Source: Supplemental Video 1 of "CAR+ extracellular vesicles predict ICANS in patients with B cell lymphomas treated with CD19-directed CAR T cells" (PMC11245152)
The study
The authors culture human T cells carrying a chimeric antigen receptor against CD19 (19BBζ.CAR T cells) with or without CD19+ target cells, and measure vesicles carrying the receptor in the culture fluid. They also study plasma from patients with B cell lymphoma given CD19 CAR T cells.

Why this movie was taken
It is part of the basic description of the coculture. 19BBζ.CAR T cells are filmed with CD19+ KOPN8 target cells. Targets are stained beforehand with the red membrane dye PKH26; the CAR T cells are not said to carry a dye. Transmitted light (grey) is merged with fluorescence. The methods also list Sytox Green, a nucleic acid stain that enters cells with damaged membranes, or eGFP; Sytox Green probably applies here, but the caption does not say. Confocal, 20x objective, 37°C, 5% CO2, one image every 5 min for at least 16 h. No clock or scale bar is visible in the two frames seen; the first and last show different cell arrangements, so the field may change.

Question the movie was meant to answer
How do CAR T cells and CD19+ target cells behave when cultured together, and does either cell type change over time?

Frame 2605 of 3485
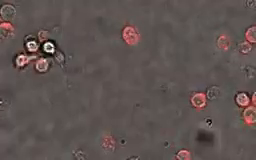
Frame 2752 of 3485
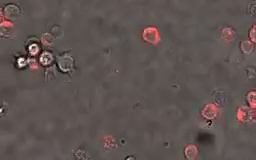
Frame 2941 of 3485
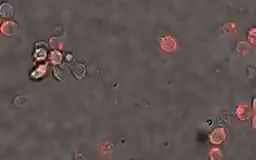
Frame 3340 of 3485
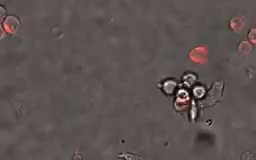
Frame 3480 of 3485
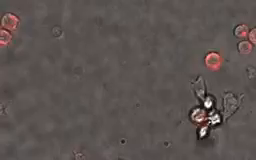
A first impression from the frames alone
PKH26 almost disappears from the moving cluster within a few images while a nearby free target stays stained. Seen: at frame 3082 the cluster contains strongly stained patches and a rimmed target. By 3181 to 3340 only small dim bands remain among several refractile cells, while the isolated target keeps its rim. Established: bleaching and failed illumination should affect both. Inference: near-synchronous target rupture, rapid membrane stripping, or several cells lifting out of the confocal plane as the cluster compacts. The simultaneous gain in dark-edged, refractile appearance favours lifting or rounding, so this is a candidate killing event but not proof.

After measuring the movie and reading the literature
Moving CAR T cell cluster loses target dye
In one movie, one crawling cluster of CAR T cells and leukaemia cells loses about four fifths of its visible red target dye within about eight images while a free target nearby stays red; cells rising out of the single focal plane is the likeliest but untested cause, and real loss of target membrane is not excluded.

What decides between rising and dying, a z-stack or a working viability dye, is not in this file, and the dye never fully came back. With that said first, here is what one event in one cluster shows.

A small knot of CAR T cells and PKH26-stained KOPN8 leukaemia cells sits in one place for most of the movie, then travels, and while travelling turns from red to nearly grey. Its red falls to 21% of its earlier level; one free target just above does not change. The largest comparable fall in 205 earlier images of the same cluster left 62%; this leaves 16%. It takes about eight images, and without a colour threshold it is smoother than it looks.

The cluster moved first: from 0.3 to over 4 pixels per image. Refractile pixels then nearly double at frame 3139, and faint haze rises as sharp red is lost. The movie shows what height can do. In 4 of 4 arriving targets there was at most 4% of the red while a floater was near, and 60 to 99% by the next distinct image. The Methods explain this: a single optical section held by autofocus. A ball of cells rolling along could therefore lose red with no target harmed.

Several measurements disagree. At equal refractility the cluster was over three times redder before than after, and no isolated target was seen to lose its red anywhere else. Refractility and red are not linked image by image, nor over the cluster's earlier history. Peak brightness overlaps before and after. I could not follow single targets or count cells reliably inside the knot. A flat stained remnant and a bright patch are drawn in and not seen again. The authors' cytometry shows membrane antigen moving to CAR T cells within 10 minutes (Suppl Fig 8A) and about 90% lysis at 24 hours, so some real loss is plausible. The green dye gives no help.

I put lifting and compaction at about 55% as the main cause, and real loss or transfer of membrane at about 33%. Both are inferences. The paper does not report the event in the text, figures and supplement pages I saw. CAR T clusters lifting tumour cells and carrying them is already published in another system. The second movie gives only a trend. What is left is a caution: in this single-plane movie, dye loss in a moving cluster should not be read as killing.

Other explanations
(a) Real loss or transfer of target membrane in the cluster (lysis, fragmentation, trogocytosis), alone or on top of lifting: about 33%. For: incomplete return, matched-refractility deficit, 0 isolated disappearances; a flat stained remnant and a bright patch drawn in between 3109 and 3181 and not seen again as such. The paper shows rapid transfer in this system: CD19+CAR+ events go from 0.01 to 12.61% after 10 min of coculture (Suppl Fig 8A), and about 90% lysis of KOPN8 at 24 h (Suppl Fig 1B). Against: no burst and no red fragment left within 42 px. Transfer into cells that stay in the plane should move dye, not abolish it (inference), and PKH26 normally stays after killing (established use). Sytox is no help: at most 20 green-excess pixels in any frame of the whole movie. Peak counts in the cluster vary from 6 to 12 with no clear fall, but peaks are not cells, so cell number is untested.
(b) Stained cells hidden among unstained ones, still in the plane: about 8%; not separable here.
(c) Video compression or colour threshold as the whole cause: about 3%; threshold-free red still falls about four- to five-fold.
(d) Bleaching, laser or display scaling: under 1%; control stable.

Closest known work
Nearest: PMC6891905 (passages opened): 'tumor cells are often lifted from the spots and carried around by the CAR T cell clusters'. Same: effector clusters lift and carry targets. Differs: adherent islands of GFP tumour cells on micropatterns, BCMA CAR, no loss of membrane dye described in the passages read. PMC7669268 (passages opened): CTL and CAR T swarming to targets; recruitment only. PMC3442097 (abstract opened): PKH26 retained after target killing and acquired by monocytes, by flow cytometry and imaging. PMC9252916 and PMC12873546 (search listing only): trogocytosis by CAR T cells. Left as new: only the measured size and timing of one dye drop in one travelling cluster, without proof of cause.

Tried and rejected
Bleaching or lamp failure: control stable. Green (Sytox) rise: no usable green. Red left behind: none in a 42-px region. Isolated targets vanishing elsewhere: 0, against 4 arrivals found by the matching search. Refractility as a full predictor of red: failed at matched levels, in step changes and over 205 earlier images. Peak brightness as a measure of height: groups overlap, not decisive. Counting round bodies: peak counts too variable, so my earlier statement that they are not reduced is withdrawn. Repeat in Video 2: trend only.

